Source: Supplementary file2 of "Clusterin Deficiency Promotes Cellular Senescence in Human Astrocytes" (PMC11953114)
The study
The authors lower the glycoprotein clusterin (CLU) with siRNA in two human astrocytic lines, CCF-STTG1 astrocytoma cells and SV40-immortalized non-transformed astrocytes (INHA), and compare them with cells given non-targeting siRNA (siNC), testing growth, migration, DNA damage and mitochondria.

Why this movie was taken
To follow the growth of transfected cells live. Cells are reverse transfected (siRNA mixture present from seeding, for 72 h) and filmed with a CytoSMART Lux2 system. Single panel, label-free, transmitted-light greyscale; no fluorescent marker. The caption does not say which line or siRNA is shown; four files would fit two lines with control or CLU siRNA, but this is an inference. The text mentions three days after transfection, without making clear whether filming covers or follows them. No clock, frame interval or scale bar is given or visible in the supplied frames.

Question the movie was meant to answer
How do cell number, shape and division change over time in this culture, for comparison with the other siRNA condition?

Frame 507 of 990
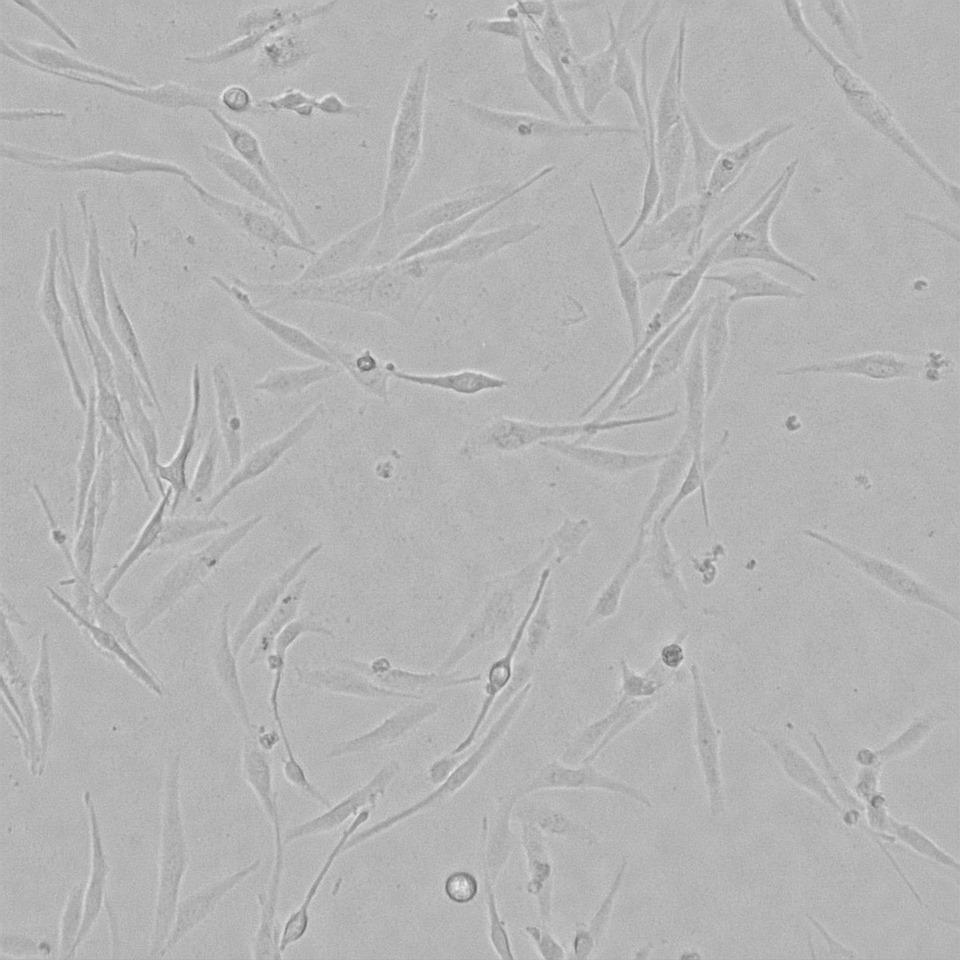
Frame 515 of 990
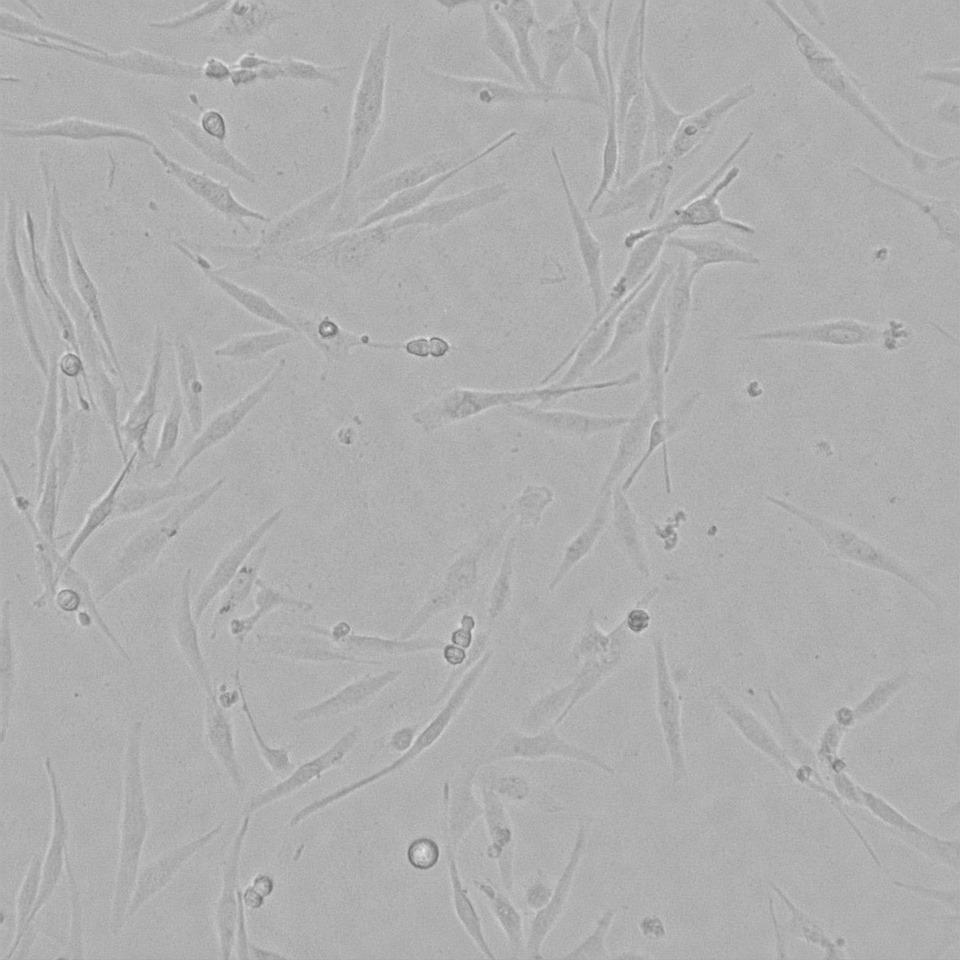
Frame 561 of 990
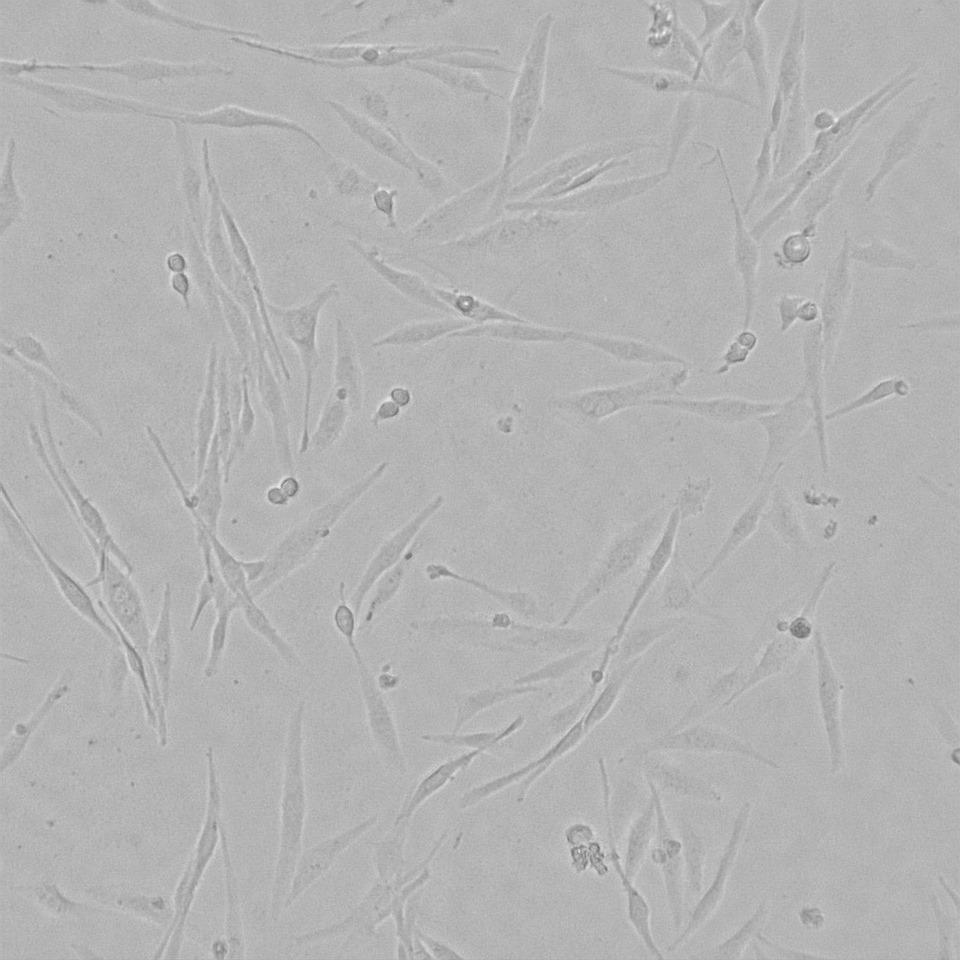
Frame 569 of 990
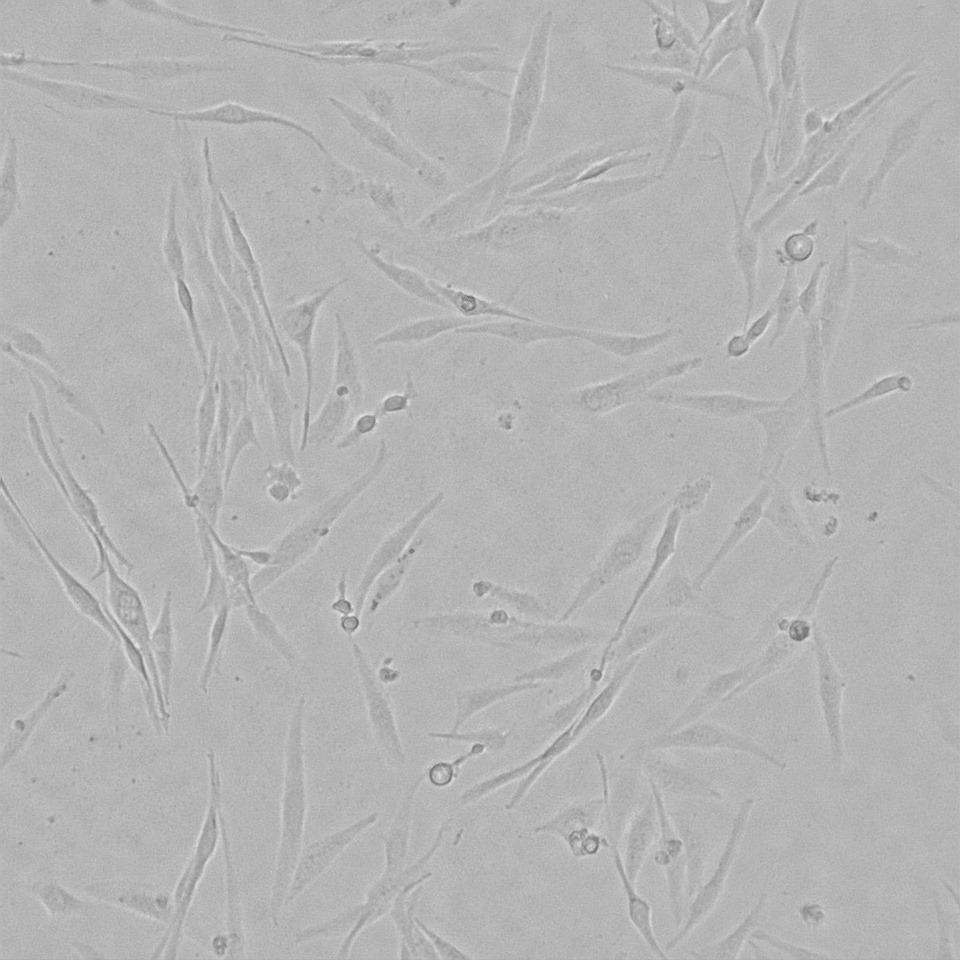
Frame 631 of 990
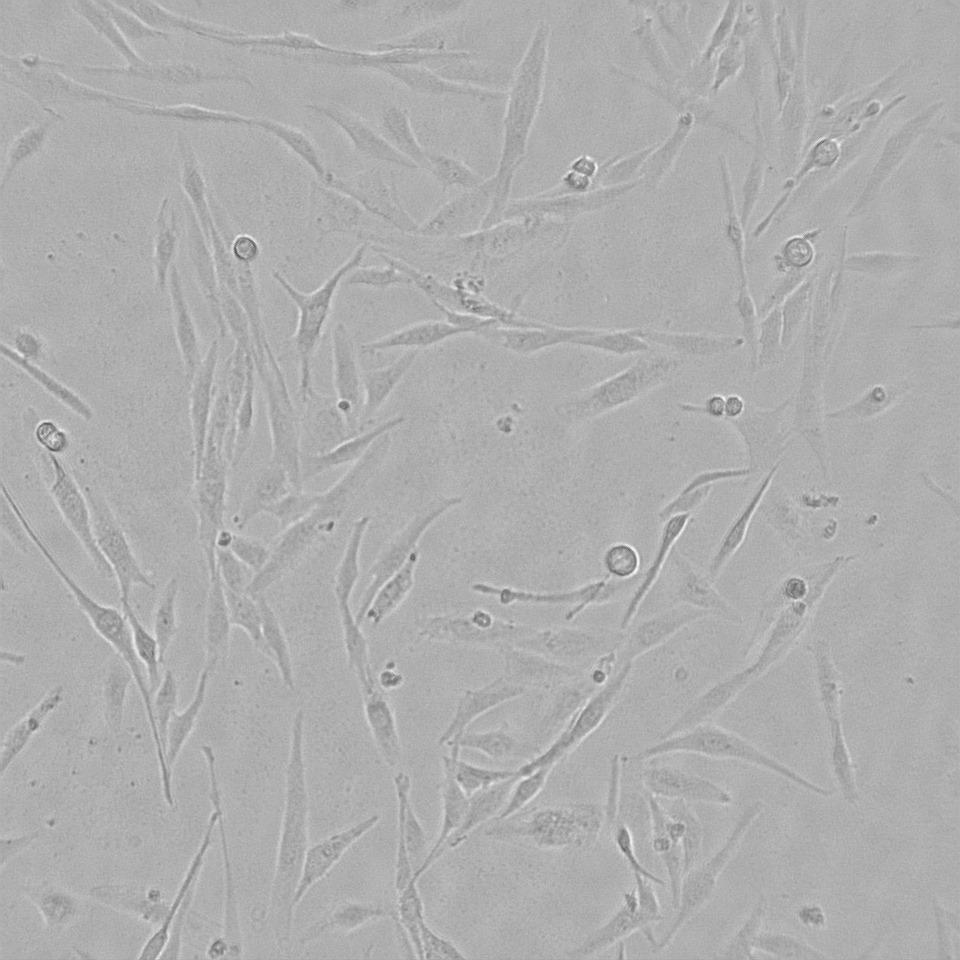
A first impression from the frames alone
Prolonged rounding appears only in the second half, and the affected spheres look larger than ordinary mitotic cells. Seen: the followed mitoses before about 500 cleave quickly, while at least four long-rounded cells appear from about 507. The bottom sphere (507-537) and tethered sphere (593-671) look visibly larger than nearby mitotic cells. The first long-lived sphere enters before the reported field jump near 511. Inference: the delayed cells may already be tetraploid, or time-dependent stress (late knockdown, damage, medium ageing, light dose) may lengthen mitosis. More cells later also gives more chances to see rare events.

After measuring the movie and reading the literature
A few outsized cells stall while dividing
In this movie four of 61 rounded cells followed stayed round far longer than the rest and were larger than usual, but four cells are too few to show that stalling begins only late, and eight other large cells did not stall.

The decisive tests come first. Whether these cells are tetraploid cannot be tested, since there is no DNA label. Blind timing and per-mitosis rates in the other movies were not done. The test of 'only in the second half' was run and does not support it: 0 of 19 mitoses before 500 and 4 of 42 after (Fisher p=0.30).

What is seen is modest but real. Most cells round up and pinch in two within 4-18 recorded frames (57 timed). Four rounded cells do not. One drifts in already round and lasts until 559, at least 60 frames; a tethered one lasts 583-673; two at upper right last 547-641 and 667-935. The tethered one shows what looks like a metaphase plate. The last lies against a neighbour and may not be in mitosis at all.

The four are large: median radius 14.1 px against about 11.8 for ordinary mitotic cells (p=0.0026; descriptive, since these cells prompted the idea). The excess is clear at entry in two, weak in the 547 cell, which gains size early in its stall, and unseen in the one that drifts in.

Size is not enough. Eight of 57 ordinary cells are at least 13.5 px, two of them before 500. They take 6-18 frames (median 10 against 6), and the two biggest of all take 8 and 18. There is a mild size-time relation (rho=0.38) and, separately, a rare stall.

The other movies cut both ways. File 4 has stalls of 24-50 frames beginning at 87, 107, 141 and 379, but it is probably the other line. In file 1, probably the same line, the two clearest begin at 905 and 915, which is late. None reaches 60 frames, and file 3 was unreadable. A time effect is therefore unproven rather than excluded.

Three of the four end by blebbing, with flattening in two and perhaps three; one collapses into a dark body. Failed division and death are inferences.

A doubled genome would fit the volume, about 1.7-fold. Yet unperturbed tetraploid HAP1 and RPE-1 cells divide at near normal speed, and size alone does not predict timing in tetraploid DLD-1 clones (PMC7877541, the nearest paper I opened). What is new is only these four cells in this culture.

In the parts read, the source paper uses the movies for growth arrest only; its Discussion and Figs 3-4 were not opened. My view: spontaneous mitotic delay in oversized cells, a known kind of event, cause untested.

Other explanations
1. Time-dependent stress (late knockdown, damage, medium, light). For: 4 of 4 in the main movie are late, and so are the two clearest in file 1. Against: p=0.30; ordinary durations unchanged (p=0.37); early stalls in file 4, though probably another line. The main movie is richer in divisions than file 1 and may be the control (inference, unlabelled), which would argue against knockdown. About 0.2.
2. Not mitoses but dying, detached or cell-associated bodies. For: (d) lasts 268 frames against a neighbour; (c) ends dark; (a) has no seen entry. Against: (c) and (d) enter by the same lens-to-sphere rounding as mitoses; (b) shows a plate. About 0.5 for (d), 0.1-0.2 for (a) and (c), below 0.05 for (b).
3. Size is a focus or swelling artefact. For: (a) is very bright and loosely attached; (b) grows about 0.8 px as contrast changes; (c) gains about 1.2 px after the start. Against: ring-minimum radius also larger (11.0-13.8 vs about 10 px); (b) is sharp and large at entry; (a) shrinks slightly. About 0.15 as the whole story. No focus-matched control was run.
4. Tetraploidy alone. Against: large cells dividing in 6-18 frames; unperturbed tetraploid HAP1 and RPE-1 cells are not slower. For: some 4N DLD-1 clones are slower. About 0.05; a risk factor remains possible.

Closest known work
Nearest, PMC7877541 (opened by passages): mitosis timed from rounding to anaphase by phase contrast in tetraploid clones of different size. Same readout and question; it reports that size alone does not explain duration, that small 4N DLD-1 clones are slower and that 4N RPE-1 are not. Differs: made clones, no rare extreme stalls in the passages read, not astrocytic. PMC10257419 (opened by passages): untreated diploid and tetraploid HAP1 take 34 and 30 min; tetraploids stall far longer only with a drug. Not opened, abstract openings only: PMC2289843 (multipolar mitoses in cancer cells), PMC6721694 (polyploidy and multipolar division after heat). Left as new: only the four cells in this culture.

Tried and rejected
Time trend in ordinary durations: none. Stage jump as cause: (b)-(d) start after the main shifts at 509-511 and 527-531, and (a) is round before 511. (c) starts just before smaller shifts at 549-551 and 559-561, which is not excluded as a disturbance. Frozen frames: none, lowest frame difference 3.07 grey levels. Swelling as the only source of size: rejected for (b) and (d), not for (c), untestable for (a). Automated track length as duration: rejected, since most long tracks were flat cells or debris. First detector runs gave no output and were repeated with a faster version, so early and late frames were scanned by slightly different code; strips were read by eye for both. Minutes: no clock found.

